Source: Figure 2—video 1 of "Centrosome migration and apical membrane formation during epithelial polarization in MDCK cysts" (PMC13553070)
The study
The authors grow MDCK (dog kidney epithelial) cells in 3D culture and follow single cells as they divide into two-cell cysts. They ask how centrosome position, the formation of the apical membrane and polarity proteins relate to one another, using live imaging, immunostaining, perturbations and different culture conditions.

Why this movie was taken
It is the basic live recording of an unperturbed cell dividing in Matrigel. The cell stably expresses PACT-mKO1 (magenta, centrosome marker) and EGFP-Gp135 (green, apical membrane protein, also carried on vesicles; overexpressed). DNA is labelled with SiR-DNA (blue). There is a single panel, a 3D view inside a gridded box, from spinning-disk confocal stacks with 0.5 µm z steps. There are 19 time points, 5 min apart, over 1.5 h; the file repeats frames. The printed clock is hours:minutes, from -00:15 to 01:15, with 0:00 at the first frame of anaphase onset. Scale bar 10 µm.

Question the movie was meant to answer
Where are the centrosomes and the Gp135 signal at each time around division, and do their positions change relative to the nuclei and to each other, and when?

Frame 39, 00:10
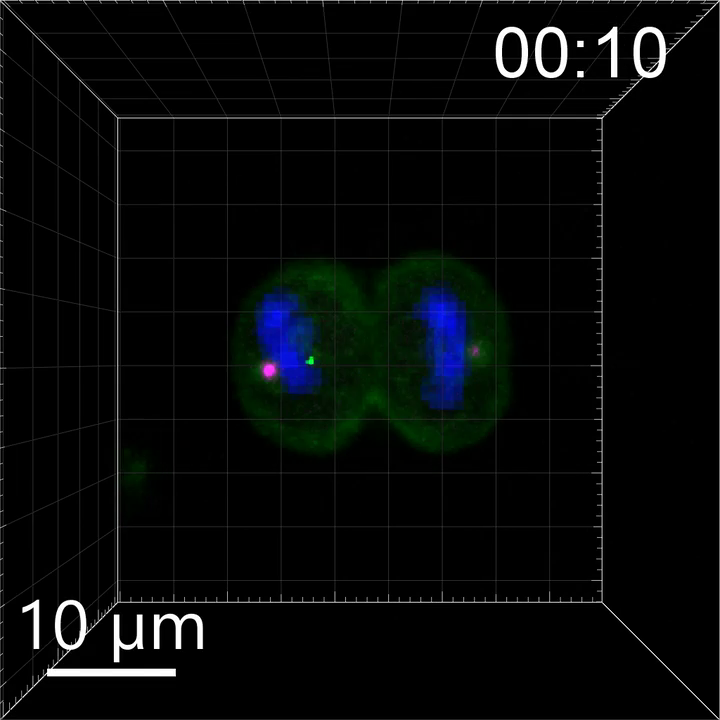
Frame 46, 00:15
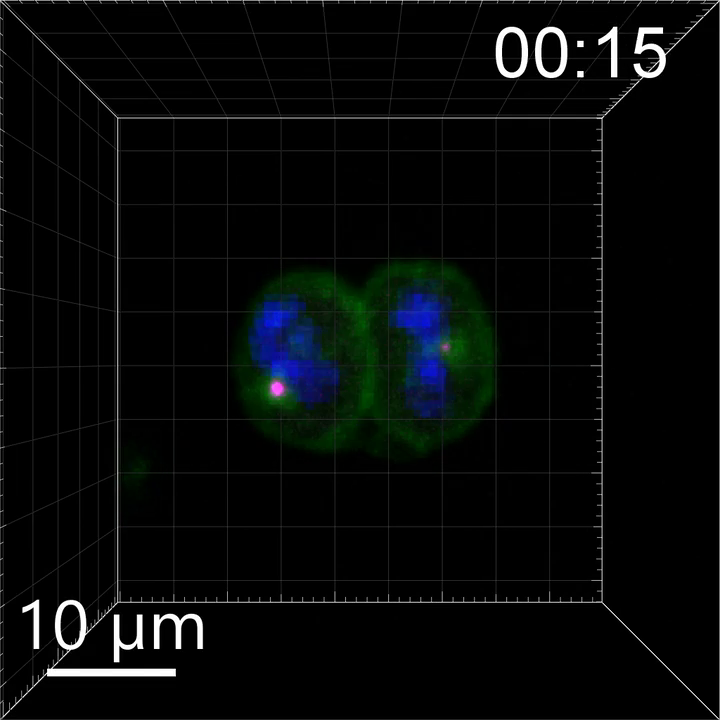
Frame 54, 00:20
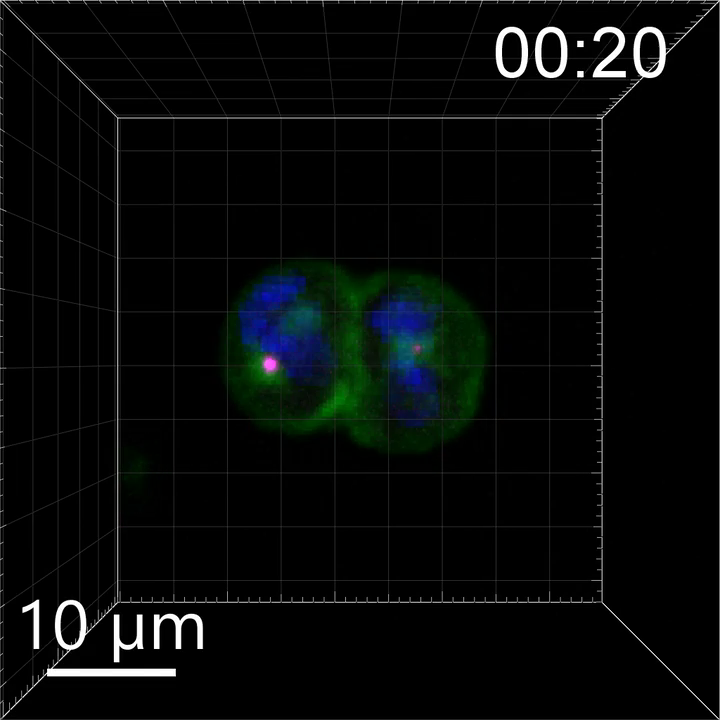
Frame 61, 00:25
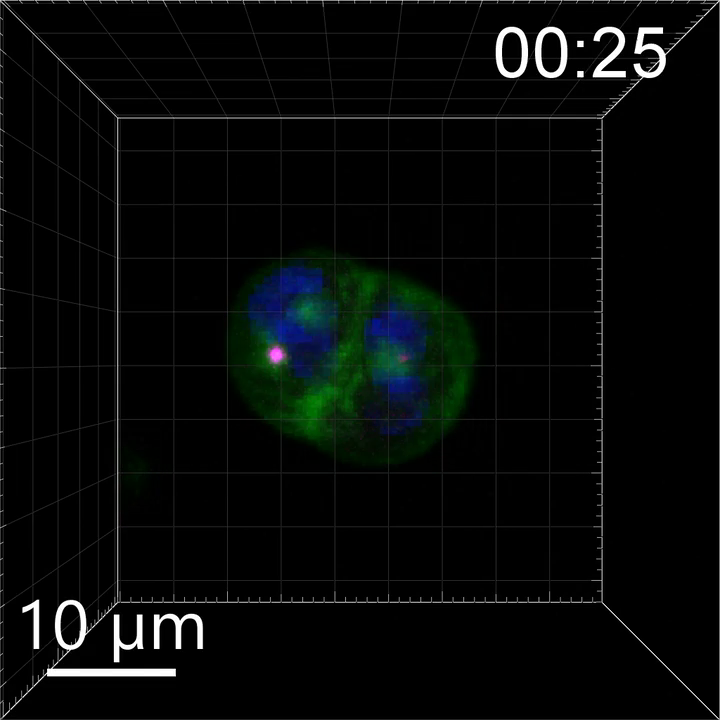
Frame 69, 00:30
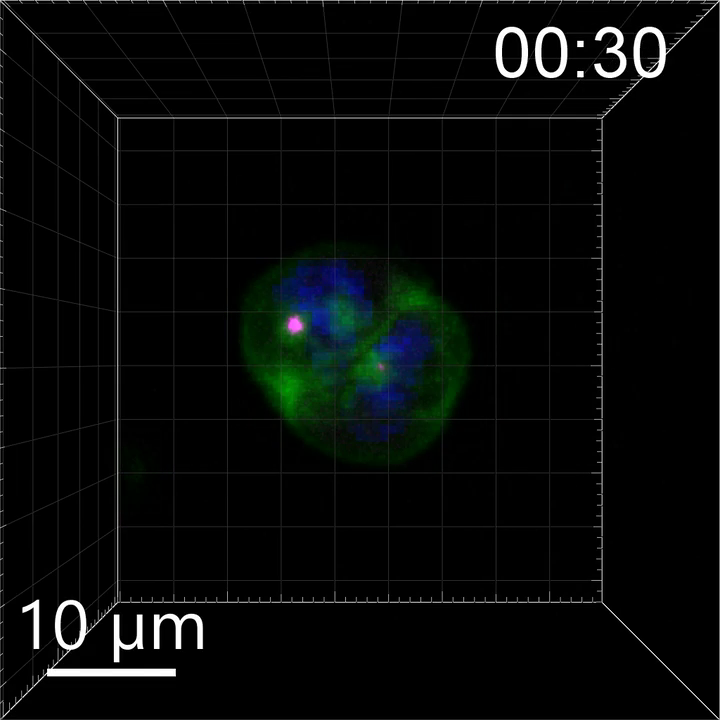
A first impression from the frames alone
A centrosome and Gp135 vesicles may take a short route through a gap in the reforming nucleus. Frames: from 00:15 to 00:25 the fainter centrosome and its Gp135 cloud sit in a dip, then a gap, between two DNA lobes, and appear on the contact-facing side at 00:30. In the other daughter, DNA curves around a Gp135 patch while the brighter centrosome stays at the flank and lags. Established: anaphase chromosomes often form a ring around the spindle axis, and toroidal nuclei with a centrosome in the hole are known under some perturbations. Inference: an on-axis centrosome might pass through a transient opening before the nucleus closes, whereas an off-axis one must go round. That would explain the lag by geometry instead of centrosome age. Projection could instead place the centrosome above or below the nucleus.

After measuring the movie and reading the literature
Centrosome may follow a notch in reforming nucleus
In one daughter of one dividing kidney cell, the centrosome and its vesicles cross from the outer to the inner side of the new nucleus where its DNA looks thin, but this full crossing was seen in only 1 of 6 daughters examined, and flattened images cannot tell a notch from a hole or a passage over the top.

The decisive tests, orthogonal slices and a nuclear-envelope marker, could not be run: only flattened renderings exist here. A complete crossing in a deep DNA trough was seen in 1 of 6 centrosome-containing daughters in 3D, with a partial, shallower resemblance in 1 more.

After anaphase the two centrosomes start on the outer sides of the daughter nuclei and must reach the contact side, where the apical membrane will form. In the daughter with the fainter centrosome, it moves from -2.4 um at 0:10 to +1.1 um at 0:30 and +2.3 um at 0:40 relative to the nuclear mid-line, within 0.44 um of the nuclear centre along its length. Projected DNA on the easiest path falls from 0.76 to 0.47 of the nucleus's bright level (a check agrees). Gp135 fills the trough and leads from 0:20. In the sister the ratio is 0.67-0.81 through 0:30 and the centrosome stays outside through 0:40. The difference is clear only at 0:25-0:30; at 0:40 it is 0.56 against 0.58. The 0:35 image repeats 0:30, so the crossing is one 5-minute step.

I favour a notch or saddle, at about 50%. A convex nucleus should keep its DNA projection full, and an edge-on ring would cover its own opening. Neither hole nor notch is shown.

In the p53-knockout movie, one daughter has Gp135 on both sides, then a strand joining through a waist, with the centrosome at the mid-line by 0:40. Its trough, 0.65-0.71, lies within the range of nuclei without a crossing, and it was not followed past the mid-line. Neither suspension daughter shows a deep trough, although one centrosome appears to cross the nuclear projection. DNA is also low at a Gp135 patch far from the brighter centrosome, and one centrosome-free nucleus is indented, so the trough need not depend on a centrosome.

The geometry-instead-of-age claim is not supported. At 0:05 the brighter, later centrosome was nearer the axis (my arithmetic); the order matches the prediction only from 0:10. One pair cannot decide it.

The source text reports the inward migration, shared vesicle path and overexpression-dependent patch. I found no mention of a notch, but no figure could be opened. The nearest paper opened describes centrioles moving along the envelope or through the cell centre; another reports the oldest arriving first. What remains new is one coincidence of centrosome, cargo and notch, with cause and function untested.

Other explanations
1. Centrosome passes over or under a closed nucleus (about 25%). For: projection only, residual DNA; in suspension a centrosome appears, by eye, to cross over the nucleus with bottleneck 0.73-0.80 and solidity 0.90-0.93. Against: a plain convex nucleus should give full DNA signal there, and it falls to about half.
2. Chance lobing or rotation and projection producing an apparent route (about 15%). For: the doublet turns; lobed, DNA-poor places also occur away from centrosomes (brighter daughter's Gp135 patch; the smaller acentrosomal nucleus, solidity 0.75-0.79 at 0:30-0:45). Against: position was measured in the nucleus's own frame relative to the sister.
3. Passage through an enclosed transient hole (about 10%). For: a p53-KO plate seen nearly face-on has its centrosome over the middle, but red saturation makes the dark spot uninterpretable. Against: no enclosed hole was demonstrated in any movie.
Sub-claim that on-axis offset, not centrosome age, explains the lag: not supported, and not testable with one pair. At 0:05 the positions in a check give, by my arithmetic, about 0.06 um offset for the brighter centrosome and 1.05 um for the fainter, the reverse of the prediction; the order matches only from 0:10. In suspension the brighter centrosome appears to reach the contact side first (by eye), so brightness does not fix the order.

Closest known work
Nearest: PMC2893098 (opened, passages). In dividing HeLa/MCF10A cells, centrioles move either along the nuclear envelope or through the cell centre along microtubules to the bridge, with large cell-to-cell variation. Same: post-mitotic movement from pole to bridge by more than one route. What is left as new: only the coincidence of one centrosome and its Gp135 cloud with a DNA-poor notch, in one MDCK daughter.
PMC8933627 (opened, passages): the oldest centrosome moves to the bridge first and has more Rab11 endosomes. Same: asymmetric arrival with endosomes. Differs: explained by age, not nuclear geometry.
PMC4350100 (abstract only): nuclear lobulation with defective centrosomal microtubules after YB-1 knockdown. Differs: perturbation; no centrosome passage in the abstract.
PMC10822581 (abstract only): toroidal nuclei as a chromosomal-instability marker. Differs: no centrosome route in the abstract.

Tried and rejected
Euler number as a hole test: unstable values (1, -1, 0) because of threshold and masked magenta pixels. Dark spots in B-R in the p53-KO movie coincide with saturated red and are not holes; re-measured with background-limited red subtraction. The p53-KO frame 50 merged both nuclei, so its numbers were discarded.
Measurements against the reading: main movie daughters do not differ in bottleneck at 0:10-0:15 and are 0.56 vs 0.58 at 0:40; metaphase/anaphase plates also give 0.62-0.88, so moderate values are not specific; p53-KO upper daughter is only 0.74-0.88 while Gp135 sits on both sides and 0.65 at 0:40; suspension daughters 0.73-0.89 after anaphase; acentrosomal smaller nucleus reaches 0.64. DNA and Gp135 are anticorrelated in both daughters, -0.18 to -0.59, including away from the brighter centrosome. At 0:15 the brightest Gp135 does not lead the centrosome, and at 0:20 DNA at the leading patch is still 0.71 of p95. The acentrosomal nucleus comes from an unequal division, so it is a weak control.

